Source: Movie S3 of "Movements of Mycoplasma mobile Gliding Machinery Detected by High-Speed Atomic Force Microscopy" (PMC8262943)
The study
M. mobile is a flask-shaped bacterium without a cell wall that glides on solid surfaces. Its gliding machinery has surface proteins and an internal structure, known from electron microscopy to include chains of particles. The authors scan the upper surface of living cells (gli521 P476R mutant strain) fixed to glass, with and without the ATPase inhibitor sodium azide.

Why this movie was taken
It compares processing steps on one recording. Upper left, original; upper right, bandpass filter; lower left, bandpass plus drift correction; lower right, bandpass, drift correction and averaging of three consecutive frames. There is no fluorescent marker; the colour scale represents relative height (brighter presumably higher). Cell front towards the bottom. Particle scans generally covered 200 by 200 nm (100 by 100 pixels); the interval is probably 330 ms per frame, inferred from the 3.3× playback. Azide is not stated for this movie; 15.4 mM is possible. Black borders or a blank panel are probably processing artefacts.

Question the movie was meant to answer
How does each processing step change what can be seen and followed on the cell surface?

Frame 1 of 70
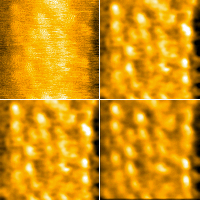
The upper surface of a living *Mycoplasma mobile* cell, fixed to glass, is being traced by the AFM tip. With no cell wall, only a soft membrane and its surface proteins separate the tip from the machinery inside. In other work, gliding depends on large surface proteins, including the leg Gli349 and the force-transmitting Gli521, which catch and pull sialylated oligosaccharides on the substrate. Inside lie chains of particles related to F-type ATPase subunits, thought to turn ATP hydrolysis into leg movement.

Here the cell's convex back dominates the original height map, falling away at both flanks and hiding most fine relief. Once that curvature and the scan noise are filtered out, the cell shows discrete protrusions lined up in rows running roughly along its long axis, slightly oblique. Neighbours in the clearest rows sit about 34 nm apart if the scan spans 200 nm, close to the 31 nm of isolated internal chains (PMC8406192). The same protrusions persist, smoother, after averaging of successive frames, so they are probably real structures. Their order and spacing suggest the internal particles pressing up beneath the membrane, although surface proteins remain possible.

One frame cannot say whether the machinery is active. The study's movie under 15.4 mM azide shows this same recording, so the motor is probably partly inhibited; that dose lowers the ATPase turnover of the isolated machinery by about 30% (PMC6935860). The coming frames test whether particles shift individually, beyond whole-cell drift, and which processing lets them be followed.

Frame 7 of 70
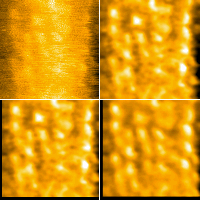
The particle lattice stays largely in place for about 2 s (at the inferred frame interval), so the cell holds a stable, ordered scaffold with no clear collective rearrangement. Before drift correction most protrusions slide together, about 6 nm toward the cell front and 4 nm toward the gentler flank. Correction removes most of this, marking it as movement of the whole cell or stage. This strain can glide normally at micrometres per second (PMC8406192), but a cell fixed to glass is not expected to, so its staying put says little about motor activity.

One particle near the rear dims in the averaged view while still standing out in the single frame. The average behaves like the mean of the current scan and the next four, five scans rather than the stated three, so this particle may be about to sink or move. Its single-frame position is also a few nanometres off toward one flank, too little to call a step yet.

Particles along the steep flank brighten and fade between scans, probably partly from unstable tip contact. Averaging suppresses this and leaves a row at roughly 35 nm spacing, supporting repeated chains, but it could also blur brief individual movements.

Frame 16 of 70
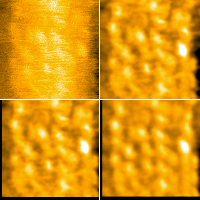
Over about 3 s, the machinery keeps its lattice while individual sites change. The clearest local movement is at the rear corner of the gentler flank: a particle steady through frame 14 lies about 11 nm inward, across its chain, from frame 15 onward, while the next particle in the chain holds. The change takes less than about 0.3 s and leaves a lower peak. A unit changing conformation could do this, but so could one peak sinking as a close neighbour rises.

The rear-central particle flagged earlier is still visible two frames later, then flattens into the background by the next frame and stays absent, without a clear step, so it probably sank, detached or lost contact with the membrane above it. Toward the front, two sites that were faint become distinct protrusions.

Along the steep flank, one front particle fades and the next particle rearward becomes very prominent. That site was already occupied, so this is a change in relief, not travel along the chain. Local pushing from inside could explain it, but uneven tip contact is likely there.

Averaging makes persistent sites easier to follow. However, it shows the prominent flank particle before its full rise in the single frames, as an average over later scans should. ATP-driven motion remains unproven.

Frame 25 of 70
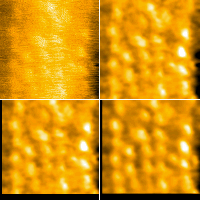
The flank chain now stands out more fully while its particles hold their places. The prominent particle stays fixed after drift correction. Its front neighbour appears briefly at frame 18, is faint or lost in several of the next four scans, then rises at frame 23 and stays; by frame 25 the rearward neighbour and another toward the front are also distinct. The averaged view gives four sites about 35 nm apart, so the chain was probably there throughout, with changing relief. The front site had faded earlier, so its return argues against permanent loss. Local lifting from inside could do this, but so could steadier tip contact on the slope.

Nearer the rear, a weak protrusion appears in a sparsely filled patch, clearest in the average; a returning or newly raised particle is possible. The central lattice is otherwise stable.

The uncorrected cell slides about 6 nm toward its front, which correction removes. Averaging steadies weak central sites that flicker singly, but shows the lasting flank rise gradually, several scans early. No particle clearly steps.

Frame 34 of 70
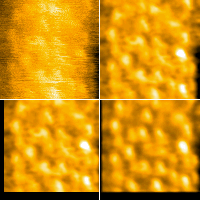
The machinery now gives its clearest single-particle shift so far. Over about 3 s, most of the lattice holds still, including the prominent flank particle and the chain on the opposite side. One protrusion near the front, though, moves about 12 nm farther from the steep flank, across the chain rather than along it. It stays put through frame 31, has shifted by frame 32 and holds there through frame 34, so the change takes no more than about 0.3 s. Its fixed neighbours rule out whole-cell drift. An internal unit changing conformation beneath the membrane could do this, but one particle sinking as another rises nearby would look similar.

Other sites reorganise too. In the same scan, the frontmost flank particle rises sharply and stays tall. A front particle fades from its place, two central ones blur together, and the broad central protrusion resolves into two sites in the average. The flank site between the two tall ones fades again by frame 34, leaving tip contact in question there.

Averaging makes the shift easy to see, but shows it by frame 31, before the single scans do.

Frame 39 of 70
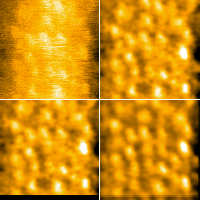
The machinery shows another candidate for local movement, and this one fits its chain pattern. In the front half of the cell, a protrusion stays on its site through frame 37, weak and spread out at times. It stretches away from the steep flank in frame 38, and by frame 39 a peak stands about 20 nm or more to that side while the old site is faint. Neighbours hold, so this is local. The new peak fills a gap in the adjacent chain, about 35 nm from the particles ahead and behind, where a weak peak already showed at frames 35 and 36. That makes an existing chain particle rising as another sinks more likely than one particle travelling, and tempers the step reading at frame 34.

Centrally, the blurred pair separates again, so that blur was not a lasting rearrangement.

The whole cell now drifts about 8 nm toward the steep flank and 6 nm rearward, unlike directed gliding. Correction removes this; averaging clarifies the chains but shows old and new sites together, hiding the order of the exchange.

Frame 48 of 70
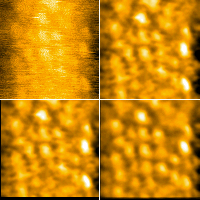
The machinery keeps its scaffold, but relief within it moves from front to centre and rear. Between frames 41 and 42, about 0.3 s, the rear-central particle rises sharply and its peak lies about 12 nm farther from the steep flank; it holds there through frame 48. The particle two places ahead in its row also rises and settles about 8 nm to the same side, while the particle between them and the chains at both flanks hold. Paired internal units changing conformation could do this, but so could neighbouring peaks exchanging height. Toward the front, two prominent protrusions fade in turn, the second gone by frame 43, without stepping to neighbouring sites. Internal units releasing the membrane could do this, as could changing tip contact.

The peak that appeared at frame 39 strengthens at frame 41 but is nearly lost at 42, and its former site is the stronger one in the latest average. That return favours alternate rising of fixed sites over one travelling particle.

Uncorrected, the cell drifts about 10 nm rearward by frame 42, then back about 6 nm toward its front by frame 48, a reversal unlike gliding. Averaging steadies the central rows, but already dims the front flank particle, still prominent in the single scan.

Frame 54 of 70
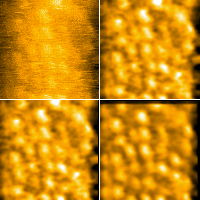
The machinery again changes relief at fixed sites, mostly on its steep-flank side, while the central and opposite chains hold. The front flank particle, prominent at frame 48, flattens at frames 49 and 50. It returns at frame 51 beside a second peak about 20 nm inward. Both stand together through frame 52 and weaken at frame 53; only the inner one is strong at frame 54. Their coexistence argues against one particle stepping inward and favours separate sites rising and sinking. Internal units may be pushing on the membrane independently, though contact on the slope could contribute.

The long-prominent flank particle drops sharply between frames 53 and 54, within about 0.3 s, without an obvious step. A nearer-central particle fades after frame 51 and becomes a weak streak.

Uncorrected, the cell drifts about 6 nm rearward and 6 nm toward the steep flank, still unlike gliding; correction keeps the lattice registered. At frame 54 the average has nearly lost the flank particle that was strong one scan earlier, further evidence that it includes later scans.

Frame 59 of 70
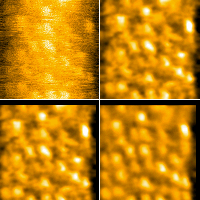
The machinery keeps its scaffold while a few sites change relief. Near the rear of the steep flank, a protrusion faint through frame 58 becomes the strongest feature at frame 59, enough to show in the original height map. This looks like a rise in place within about 0.3 s, though slope contact could exaggerate it. The long-prominent flank particle ahead of it stays lost. Farther inward and frontward, another site peaks at frame 56, sinks at 57 and recovers by 59 without travelling.

A front-central particle gives another candidate for a sideways shift. It stands in place at frame 56, is weak and already displaced at 57, then is clear about 10 nm farther from the steep flank at 58 and 59, while neighbours hold within a few nanometres. That direction matches frame 34. An internal unit changing conformation would fit, but so would paired rising and sinking.

The uncorrected cell drifts about 10 nm rearward and 4 nm toward the steep flank. Averaging begins to brighten the rear flank site by about frame 56, well before the single scans, as expected if each average combines the current scan with the next four.

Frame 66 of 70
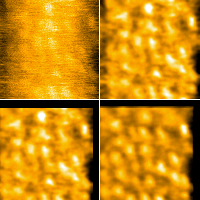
The machinery keeps its scaffold, and one front-central particle now appears to reverse its earlier sideways shift. It holds through frame 64, then lies about 10 nm nearer the steep flank at frames 65 and 66 while most neighbours hold within a few nanometres. The latest average also shows the new position, so it probably persists. An internal unit switching between two conformations could produce such a reversal, but so could two nearby peaks alternating.

The rear flank particle stays prominent through frame 64, nearly vanishes at 65, and returns to the same site at 66. The next flank site ahead, lost since frame 54, does the opposite, standing tall for the single scan at frame 62. Both changes are too brief to separate real sinking and rising from variable tip contact on the slope.

The uncorrected cell drifts about 6 nm both rearward and toward the steep flank, mostly in one jump between frames 64 and 65. Averaging hides the one-scan dropout, and already dims the rear-central particle that is still strong singly, so it probably changes within the next four scans.

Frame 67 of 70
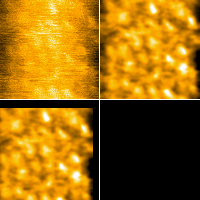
The machinery now gives another local shift, at the rear-central particle. Between these two scans, about 0.3 s apart, its peak narrows and lies about 9 nm nearer the steep flank, while the rear flank particle and most front flank-side sites hold within a few nanometres. It stays tall. This takes it back toward the position its peak held before frame 42, so two alternating positions are possible here too. The frame 66 average had already dimmed this particle, suggesting that its dimming partly reflected this shift. An internal unit tilting beneath the membrane could explain it, but two close peaks alternating in height, or a change in peak shape, remain possible.

The front-central particle that reversed earlier flattens to a weak streak near its latest site. A frontward flank site strengthens and a rear one rises, while central sites weaken, some beside a horizontal scan streak that makes those losses unreliable.

The averaged panel is blank because of processing, not because the cell changed. Frame 66 is the last with four scans after it, so the blank fits an average over the current scan and the next four.

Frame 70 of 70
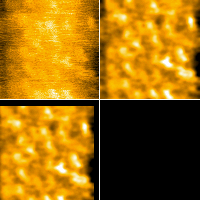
The machinery ends the recording with its scaffold intact and relief still changing at separate sites. Just inward of the steep flank, toward the front, one particle rises and broadens in frame 68 and stays tall through frame 70, within about 4 nm of its place. It was similarly tall around frame 64, so this is a recurring change. Its flank-side neighbour loses its sharp peak in that same scan and broadens toward the flank. Paired internal units could explain this, but so could slope contact. Central sites that faded beside the scan streak recover in frame 68, so those losses were probably artefacts.

The rear-central particle keeps its new sideways position through frame 70, about 11 nm from where it stood through frame 66, so the shift lasts about 1 s or more; its peak weakens by frame 69. At frame 70 a central particle lies about 9 nm rearward and toward the steep flank while neighbours hold, but no later scan can confirm it.

The uncorrected cell drifts about 5 nm frontward, still far below gliding speed. All four averages from frame 67 to the end are blank, as an average over the current scan and the next four requires. Filtering exposes the particles and drift correction isolates local changes, but neither proves ATP-driven motion.

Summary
*Mycoplasma mobile* has no cell wall, so the AFM tip can probably feel the gliding machinery through the soft membrane. In other work, internal chains of particles related to F-type ATPase are thought to drive surface leg proteins that pull on the substrate. Here the cell kept a lattice of protrusions, about 34 nm apart in rows along its long axis, through all 70 frames (about 23 s if frames are 330 ms apart); isolated chains repeat every 31 nm (PMC8406192). Within it, single sites changed relief. The flank chain stood out by frame 25 (8 s), the centre and rear rose by frame 42 (14 s), and a rear flank site rose at frame 59 (19 s). Some protrusions appeared to shift about 9–12 nm across the chains while neighbours held: near frames 15 (5 s), 32 (10 s), 42 (14 s), 58 (19 s), 65 (21 s, reversing the previous one) and 67 (22 s, largely reversing the one at 42). The whole cell drifted about 18 nm frontward by frame 37, then up to about 34 nm back, as a fixed cell or stage might, without gliding. Internal conformational change could explain the local shifts. The recording matches the study's 15.4 mM azide movie, so the motor was probably only partly inhibited, and this movie alone cannot show that ATP drives the shifts.

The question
The movie answers clearly what each step reveals, and partly how reliably particles can be followed. The original map is dominated by the cell's convex back; bandpass filtering exposes the protrusions (frame 1). Drift correction removes shared cell or stage movement, about 6–10 nm over typical intervals and tens of nanometres in all, so local shifts can be judged against neighbours, at the cost of lost edges. Averaging gives the steadiest lattice (frames 25, 48), but blurs timing: it shows changes early (frames 31, 48, 57), merges old and new sites (39) and hides a one-scan dropout (65). It behaves like the mean of the current scan and the next four, about 1.7 s, rather than the stated three scans, and it is blank from frame 67, where four later scans no longer exist. Brief events need checking in single corrected scans.

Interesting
1. Some protrusions shift about 9–12 nm sideways, in both directions, and two sites go back toward an earlier position (rear-central, frames 42 and 67; front-central, 58 and 65). This could be an internal unit switching between two conformations. Confidence is low to moderate, because two alternating peaks or a changing peak shape look similar. In the companion recordings, shifts of 8 nm or more were at least three times rarer under 765 mM azide than under 15.4 mM, with 76.5 mM between; this fits ATPase dependence, but it is one recording per dose and few events. Faster scans with blind tracking in many treated and untreated cells would test it.

2. Sites fade and return in the same place (front flank, frames 50–51; rear flank, 65–66), so relief may change over a persistent scaffold. Reappearance is clear; real vertical motion is uncertain, especially on the slope. Varying tip force and scan direction, and imaging chemically fixed cells, would separate contact effects from motion.

3. Particles in the three central rows lie side by side within several nanometres (frames 25, 48), while the row along the gentler flank is offset by about half a spacing throughout. Cross-links between some chains could set such an order, but rows across the whole field are not in common register. Confidence is low, since this is one cell and few particles. Spatial correlation across many cells and cryo-electron tomography would test it.

